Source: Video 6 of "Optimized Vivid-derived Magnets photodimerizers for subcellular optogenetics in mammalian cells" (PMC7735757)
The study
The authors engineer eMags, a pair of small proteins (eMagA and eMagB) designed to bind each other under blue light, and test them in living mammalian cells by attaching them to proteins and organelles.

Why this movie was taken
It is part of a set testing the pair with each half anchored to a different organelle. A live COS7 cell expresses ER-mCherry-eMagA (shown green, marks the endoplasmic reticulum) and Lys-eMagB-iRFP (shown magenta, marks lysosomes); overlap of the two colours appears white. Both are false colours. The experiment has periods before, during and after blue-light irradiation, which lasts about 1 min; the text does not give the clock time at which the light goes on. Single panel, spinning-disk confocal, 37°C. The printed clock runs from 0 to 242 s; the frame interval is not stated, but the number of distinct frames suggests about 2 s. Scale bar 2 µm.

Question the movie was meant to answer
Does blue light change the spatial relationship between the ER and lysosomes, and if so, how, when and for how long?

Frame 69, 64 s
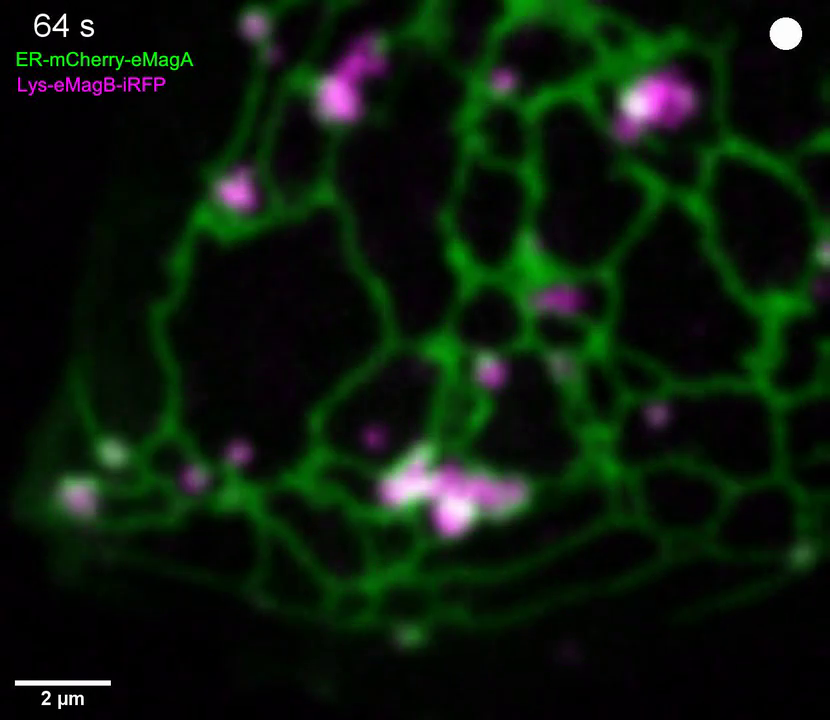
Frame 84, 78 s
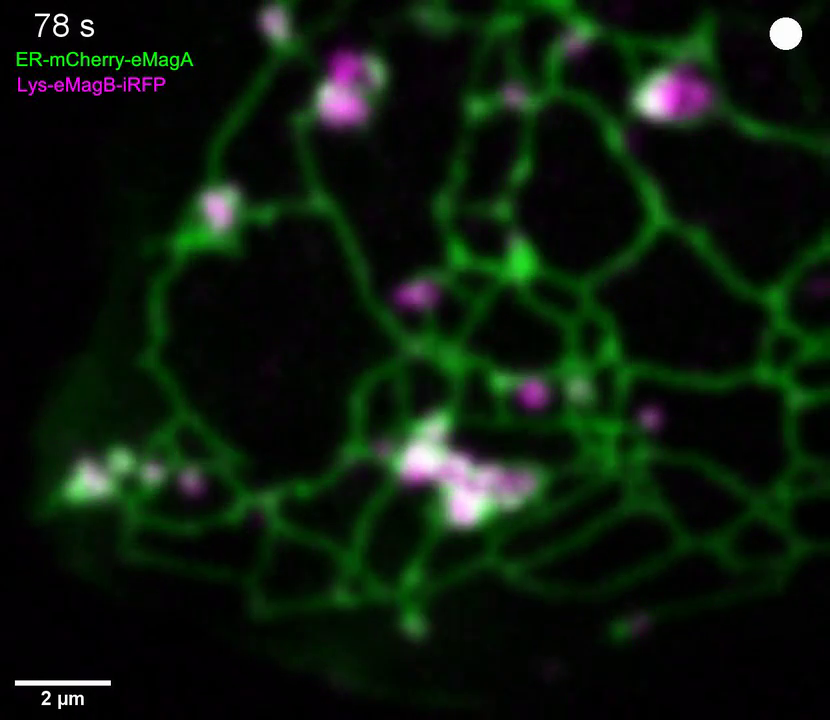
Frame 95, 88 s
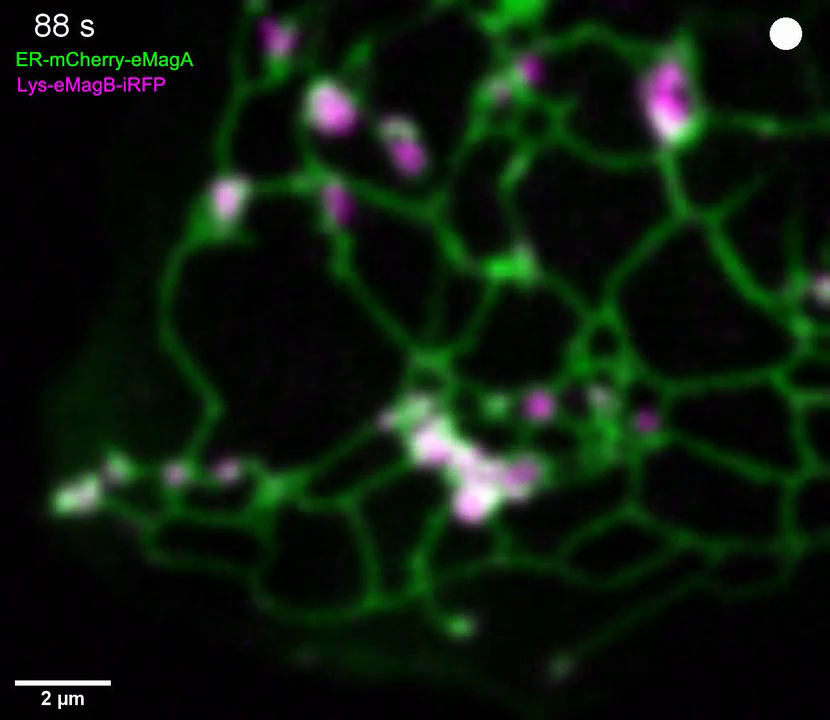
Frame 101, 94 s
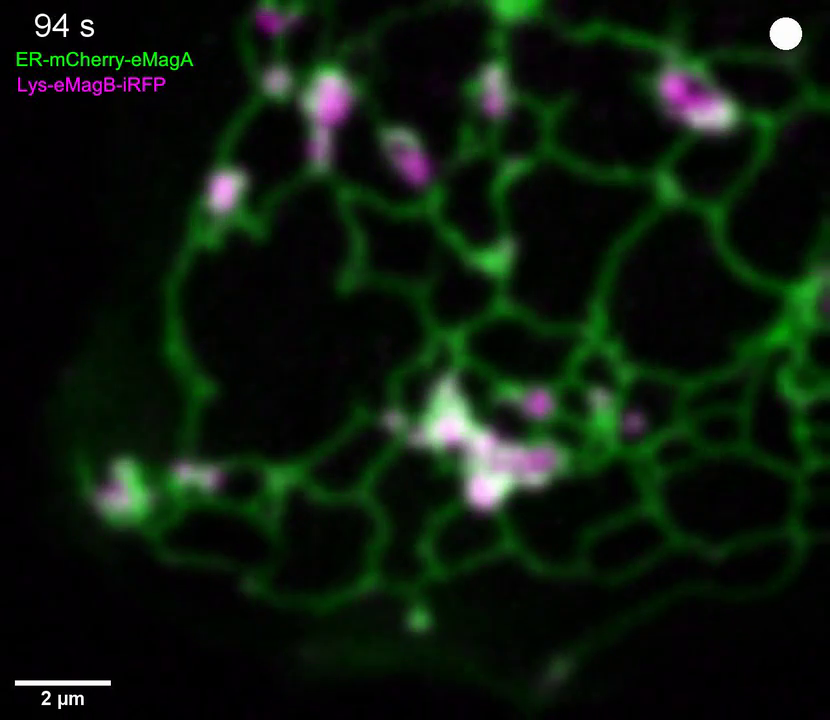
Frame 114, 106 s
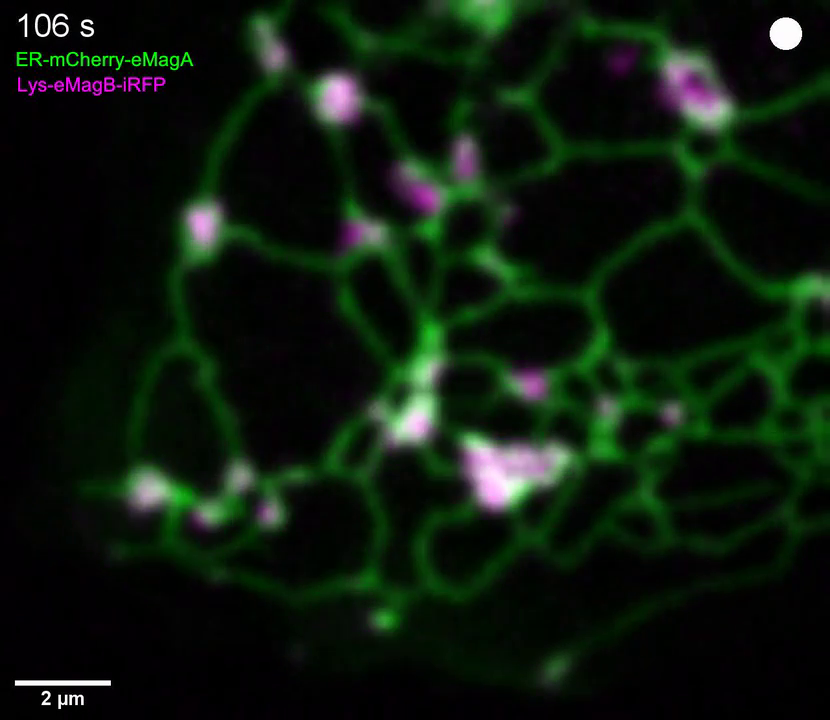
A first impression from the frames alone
IRFP brightness does not predict how much ER a lysosome captures. Seen: the central-polygon lysosome has strong iRFP but never shows a bright ER rim in light, only a small knob and a thin covering. Dimmer puncta nearby and at the left edge are strongly ER-positive over the same period. Because iRFP is fused to eMagB, this argues against the notes' suggestion that this lysosome carries little eMagB. Inference: another property limits capture, such as a glycocalyx or surface coat, native contact number, height in the cell, or a distinct lysosome class.

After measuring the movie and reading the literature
One mid-bright lysosome gathers little ER in light
In one cell, a fairly bright lysosome gathered less ER under blue light than dimmer neighbours, but it began with very little ER on it and about doubled like most others, so brightness is not the whole story but is not shown to be irrelevant.

The tests this claim needs most could not be run: many cells, 3D imaging, lysosome-class markers and tether density per membrane area. What follows is one cell.

The named lysosome is real and was followed through all 122 distinct frames. In light its ER signal rose from 32 to 69, no more than a neighbouring tubule, the smallest gain of 14 tracks; the dim punctum to its right went from 82 to 127. There is a thin film and no bright rim. The knob carries its own weak iRFP and may be another lysosome.

This does not show that brightness is irrelevant. It is mid-bright, and 6 of 6 brighter tracks also gained more. Across 43 non-independent fragments, brighter spots carried more ER in light (rho 0.61), though less strongly so in the dark too (0.43). The supported statement is narrow: brightness alone did not predict this lysosome.

Prior overlap orders the lysosomes better. ER before and during light correlate at 0.93 in 14 tracks, 0.89 in 7 spatial groups and 0.98 in 8 isolated lysosomes; points beside the lysosomes give about 0.4. In those 8, prior ER predicts gain (0.81) and iRFP does not (0.17), and the target's 2.2-fold rise is among the larger ones.

Several results go against a proportional rule. In all 14 tracks, prior ER does not predict gain (0.32), nor does its excess over local ER (0.35), and a constant added gain fits better than a constant fold. Only the 8 chosen after inspection favour the fold. Two tracks probably swapped identity. The target's ER is also fairly high in the late dark (58 against 69 in light), so part of its rise may be motion of the network. In video 9 a lysosome initially clear of a mitochondrion became strongly capped.

Bleed-through and saturation are excluded as main causes. A glycocalyx faces the lumen, the wrong side (established knowledge). Lysosome class, small height differences and true surface density are untested. In the mitochondria-lysosome movie brightness again failed to predict gain, but with 10 tracks.

The paper averages over cells and already offers expansion of existing contacts as an explanation; PMC9314359 names organelle collision as rate-limiting. What remains is a modest per-lysosome example. Seen: one weak responder and a rank order. Inferred: that proximity sets capture.

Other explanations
Contributors can overlap, so probabilities need not sum to 1. (1) iRFP spot brightness is not tether density per membrane area (blur of a small organelle, internalised or clustered iRFP): fits weak prediction; not testable without resolved membrane; 0.4. (2) The target merely drifted through sparse ER and later beside tubules, with little tethering: for, G equals tubule level in light and is 58 in late dark; against, excess over local ER rose from -40 to -1.5 in light and was -28 late; 0.35. (3) Height: width index 13 px and stable intensity resemble other bright lysosomes, so gross defocus is unlikely; a small axial offset needs 3D; 0.15. (4) Distinct lysosome class or fewer native tethers: no marker, untested; 0.2. (5) Glycocalyx: disfavoured, it lines the lumen (established knowledge), while the tether uses a LAMTOR1 N-terminal sequence intended to face the cytosol; 0.02. (6) Bleed-through or saturation: rejected, a lysosome at M 160 had G 10, and under 0.2% of pixels reach 250.

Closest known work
Nearest: PMC7735757, the source (opened): same movie, already proposes expansion of existing contacts as one option, from cell averages. Left as new: only a per-lysosome comparison in one cell (8 isolated lysosomes). PMC9314359 (opened): light-driven mitochondria-lysosome contacts; says effective organelle collision would be a rate-limiting step, akin to proximity limiting capture; different pair, no brightness analysis found in the passages read. PMC10243584 (opened): review, endosomes and their ER contacts are heterogeneous; no forced tethering. PMC8316374 and PMC4906250: search openings only, native tethers.

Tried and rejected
First tracker broke tracks; replaced, but the replacement still swapped identities in #9 and #12, so the example '7->96' from my first draft is withdrawn. Constant-fold rule as a general law: rejected for the full set. Glycocalyx, bleed-through, saturation and gross defocus: rejected or disfavoured. ER-only specks gain weak iRFP in light (6.5 to about 14), so weak spots under M 35 were dropped in a check. Log-regression (exponents 0.44 for prior ER, 0.06 for iRFP) is not relied on: it includes the swapped track, and dropping one track moves the ER exponent to 0.88. Tests needed but impossible here: many cells, 3D or super-resolution, class markers, surface tether density, a light-off or non-binding control.

